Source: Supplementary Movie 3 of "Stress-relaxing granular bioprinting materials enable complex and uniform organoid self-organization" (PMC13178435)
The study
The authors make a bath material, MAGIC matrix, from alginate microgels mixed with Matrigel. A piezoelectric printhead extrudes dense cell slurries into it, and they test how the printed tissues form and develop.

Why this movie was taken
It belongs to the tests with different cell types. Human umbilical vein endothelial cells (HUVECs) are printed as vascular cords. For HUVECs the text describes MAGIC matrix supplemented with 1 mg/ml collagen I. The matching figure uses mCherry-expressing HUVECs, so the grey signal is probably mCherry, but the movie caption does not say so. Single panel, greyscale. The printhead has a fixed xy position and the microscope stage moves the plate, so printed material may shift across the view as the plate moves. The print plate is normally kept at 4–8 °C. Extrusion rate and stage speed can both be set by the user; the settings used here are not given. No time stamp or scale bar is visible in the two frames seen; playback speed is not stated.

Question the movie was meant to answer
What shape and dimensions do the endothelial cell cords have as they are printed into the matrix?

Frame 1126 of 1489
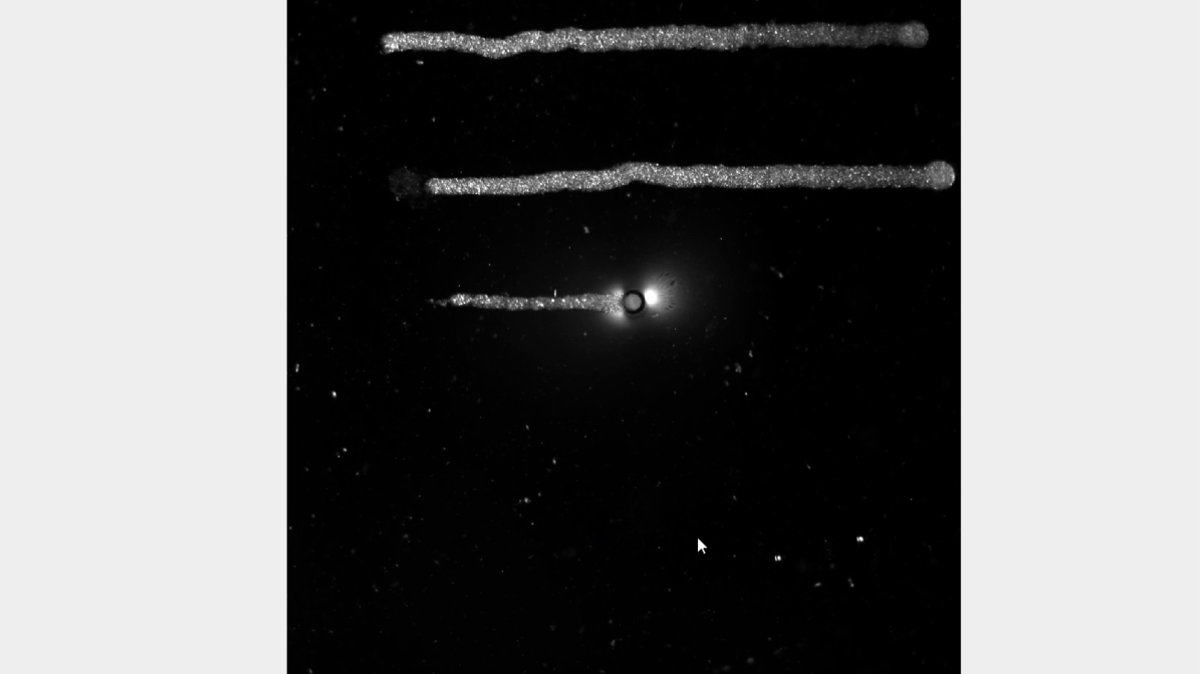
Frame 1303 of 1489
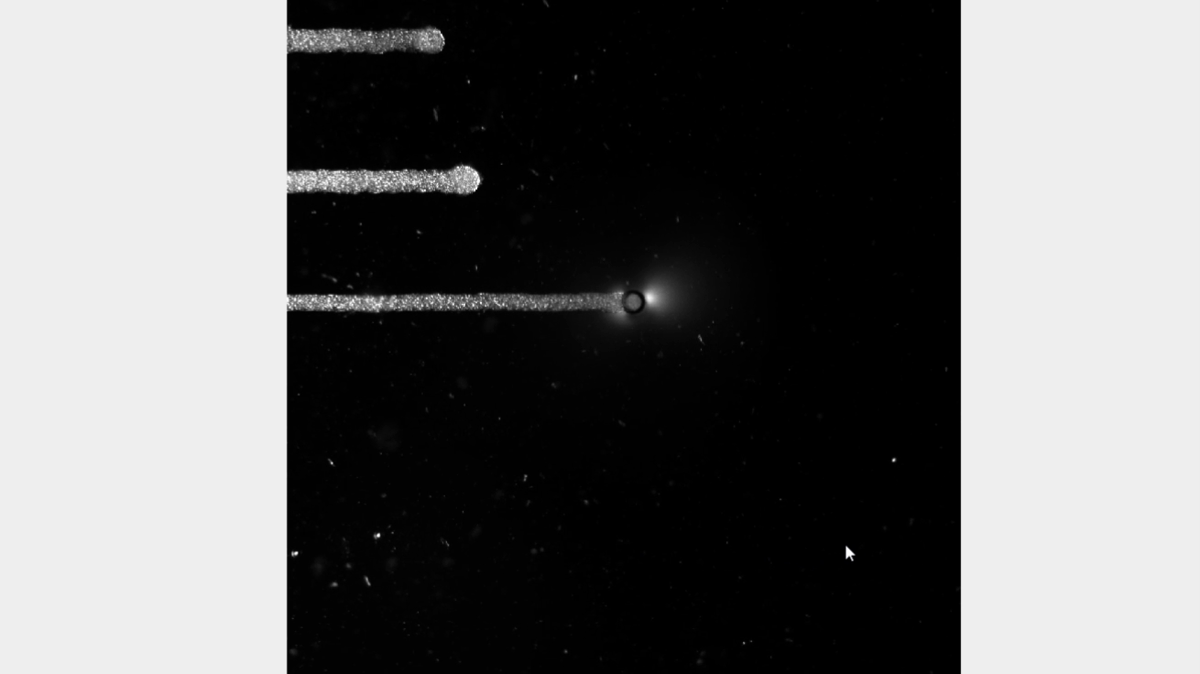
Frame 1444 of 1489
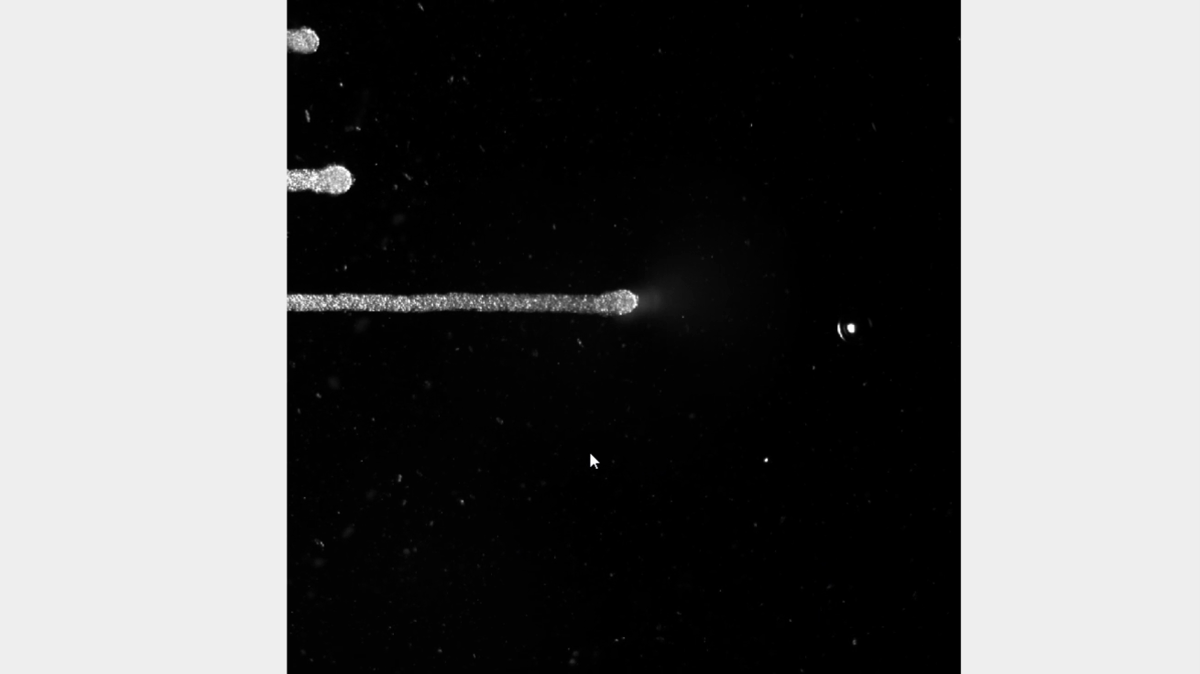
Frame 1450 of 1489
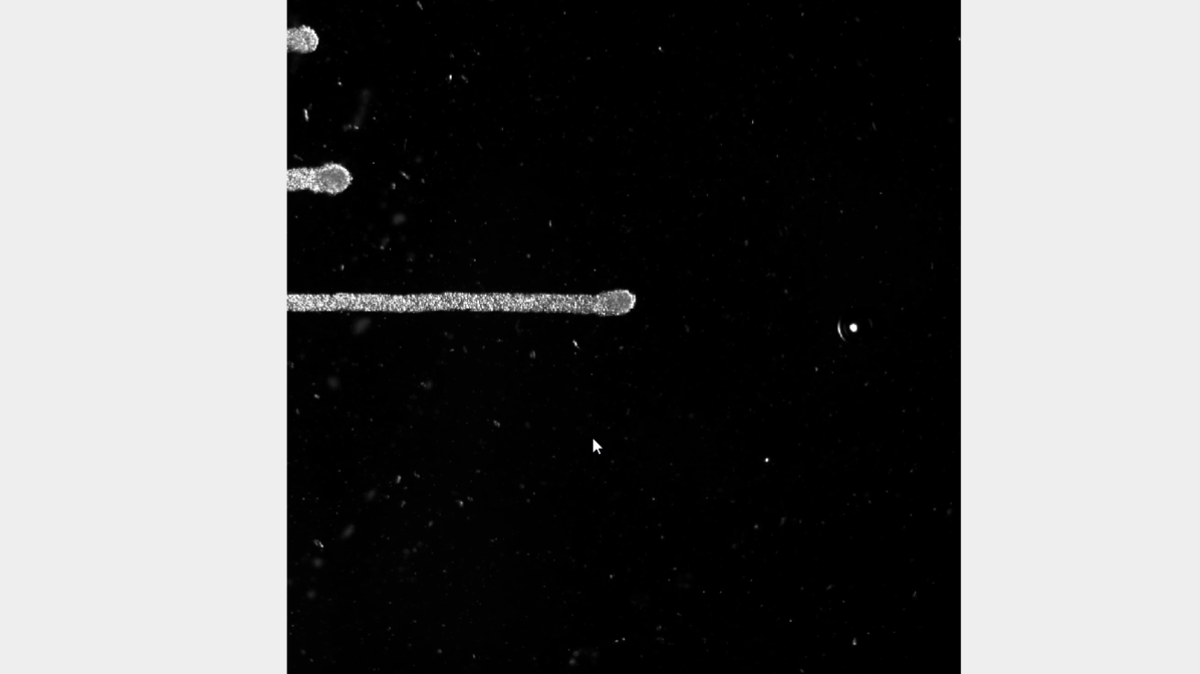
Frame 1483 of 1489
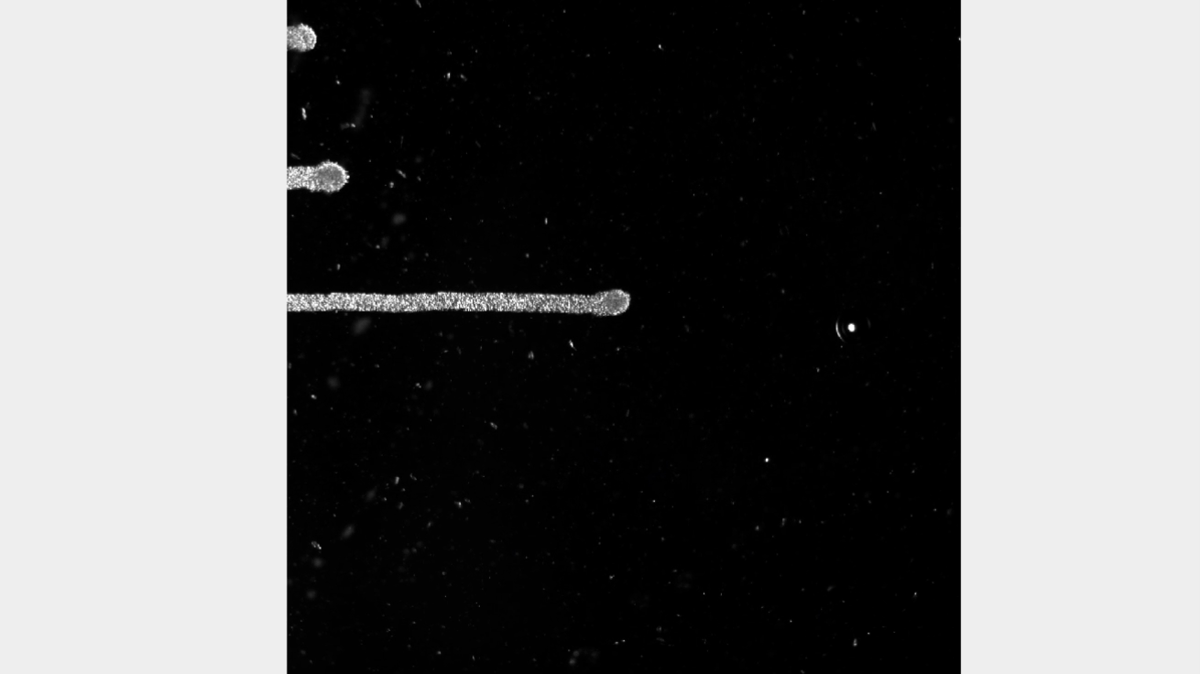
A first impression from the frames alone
Adding a cord pulls its neighbour in, as a deformation that travels with the nozzle and only partly recovers. Seen: the third cord's start tilts toward the new track first (about 1104-1126). Its bulbed end follows later, so the cord levels again by about 1273-1303. Specks on the other side of the track also move inward. Part of the displacement remains after withdrawal. Adding cell volume alone should push matrix outward. Inference: microgels along the track may compact, lose fluid or be carried vertically, leaving a denser or pre-strained sleeve around the cords that could bias later endothelial sprouting.

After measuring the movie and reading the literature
A printing nozzle tugs neighbouring printed cords inward
In both cord prints of this movie, the soft bath around a working nozzle was drawn inward by up to about a third of the nozzle's width and carried earlier cords with it; in the one print that could be followed to the end, most of this sprang back after the nozzle left.

The cause is not settled by these movies. There is no side view, no record of nozzle height, no pass without cells, no density map and no sprouting readout. What can be settled is the motion.

The endothelial cords lie in a bath of microgels and Matrigel that yields around the nozzle and then recovers. In 2 of 2 prints, earlier cords were drawn towards the working nozzle. As cord 4 was printed, points on cord 3 shifted 1-3 px outward ahead of the nozzle and then 5-11 px inward behind it, against a nozzle about 27 px wide. Specks on opposite sides moved in opposite directions, both towards the print line, so this is not drift or tilt. Printing cord 3 had pulled cord 2 in by 7-9 px.

Adding cells is not the obvious cause. Insertion moved the matrix 0.3 px, and the first 135 px of travel of print 4 added under 1 px of convergence before about 5 px came in 18 frames. Three steps came with the stage stopped (10-13, 16-19, 1408-1411). Yet travel matters too: pull kept growing during travel in print 3, and in Movie 4 while its glow stayed steady. I read this as a load carried by the nozzle, partly wake flow and partly grip on the shaft. Wetting is a weak guess: glow jumps accompany some pull steps, but some pull came before the glow or without it, and the glow may be slurry. A hidden vertical step is not excluded.

On withdrawal the bath recoiled outward in 287 of 291 specks in print 3, most strongly near the nozzle, so it is not a zoom change. Print 4 and Movie 4 recoiled too. Movies 1 and 2 were not measured.

Some displacement remained after print 3: 206 of 213 specks stayed inward by medians of 0.4-2.8 px. Five cord-2 points recovered from about half to all of their shift. In print 4 the most displaced part was out of view by then. The first reader was right about partial recovery, but a dense sleeve that guides sprouting is untested.

The source passages read do not discuss this, though Extended Data Fig. 5f shows a bent earlier cord beside the active nozzle. A review already describes nozzle disturbance and deformed features. This is a measured case of a known disturbance; what is left as new is the pull without travel and the recoil.

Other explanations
1. Compaction or fluid loss leaving a dense sleeve that biases sprouting (first reader). For: a small inward residual after print 3, in 206 of 213 specks. Against: much larger motion is recovered, and pull occurs with no travel. Density and sprouting cannot be tested here. About 10% as the main cause; a small lasting strain is likely.

2. Wake flow of a travelling nozzle (outward ahead, inward behind, forward drag). For: the 1036-1126 pattern and about 10 px forward drag near the path; pull during travel in print 3 and in Movie 4 with steady glow. Against: little pull in the first 135 px of print 4, and steps with the stage stopped. A real contributor, about 50% as a major part.

3. Unrecorded vertical step of the nozzle or plate. For: it would explain stop-stage steps, and Movie 4's brief pull as the nozzle lifts. Speck contrast changes at 7-13 (2.36 to 1.50) but not at 1090-1126 or 1408-1426. Not excluded; about 30%, and compatible with the main account.

4. Back-pressure suction at detachment (Methods). Could fit 1408-1411 or Movie 4; not the pull at the start of a print. About 10%.

5. Recovery from insertion push. Insertion moved print 4's matrix only 0.3 px. Under 5%.

6. Drift, depth tilt, zoom or focus. Opposite signs on the two sides. A zoom fit gives R2 0.52 for the recoil, because its size falls with radius, and 0.37 for the residual, with a slope in y but almost none in x. Focus does change at withdrawal, so sizes are uncertain. Under 5%.

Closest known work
- PMC11216718 (opened by passages), nearest: review of embedded bioprinting. Same: a moving nozzle disturbs the bath, the cavity behind it must refill, printed features deform, a fast nozzle is said to lower local pressure and help adjacent fibres merge, conical nozzles displace more gel. Left as new: a tracked displacement field around earlier cords, pull with the stage stopped, and the outward recoil on withdrawal; absent from the passages read, which is not proof that they are unpublished.
- PMC13512198 (opened by passages): the ink being printed is dragged by the nozzle in Carbomer; the passage does not treat neighbours.
- PMC13178435 (source, opened): yield and recovery in rheology, and a bent neighbour in Extended Data Fig. 5f.
- Work on filament disturbance in embedded silicone printing is remembered but was not found: a lead only.

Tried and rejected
- Patch tracking of landmarks that had left the view (after about frame 1189) gave meaningless values; replaced by centrelines.
- Chained speck tracking over 1-22 kept only 5 points; replaced by step medians.
- First Movie 4 run returned nothing; a lighter run worked.
- Zoom as the cause of recoil and residual: tested and rejected.
- Wetting shown by the haze changing sides: not supported, the change is gradual.
- My earlier statements that the pull is tied to the glow and that three quarters recovers everywhere were too strong; recovery at five cord-2 points runs from about 53% to over 100%.

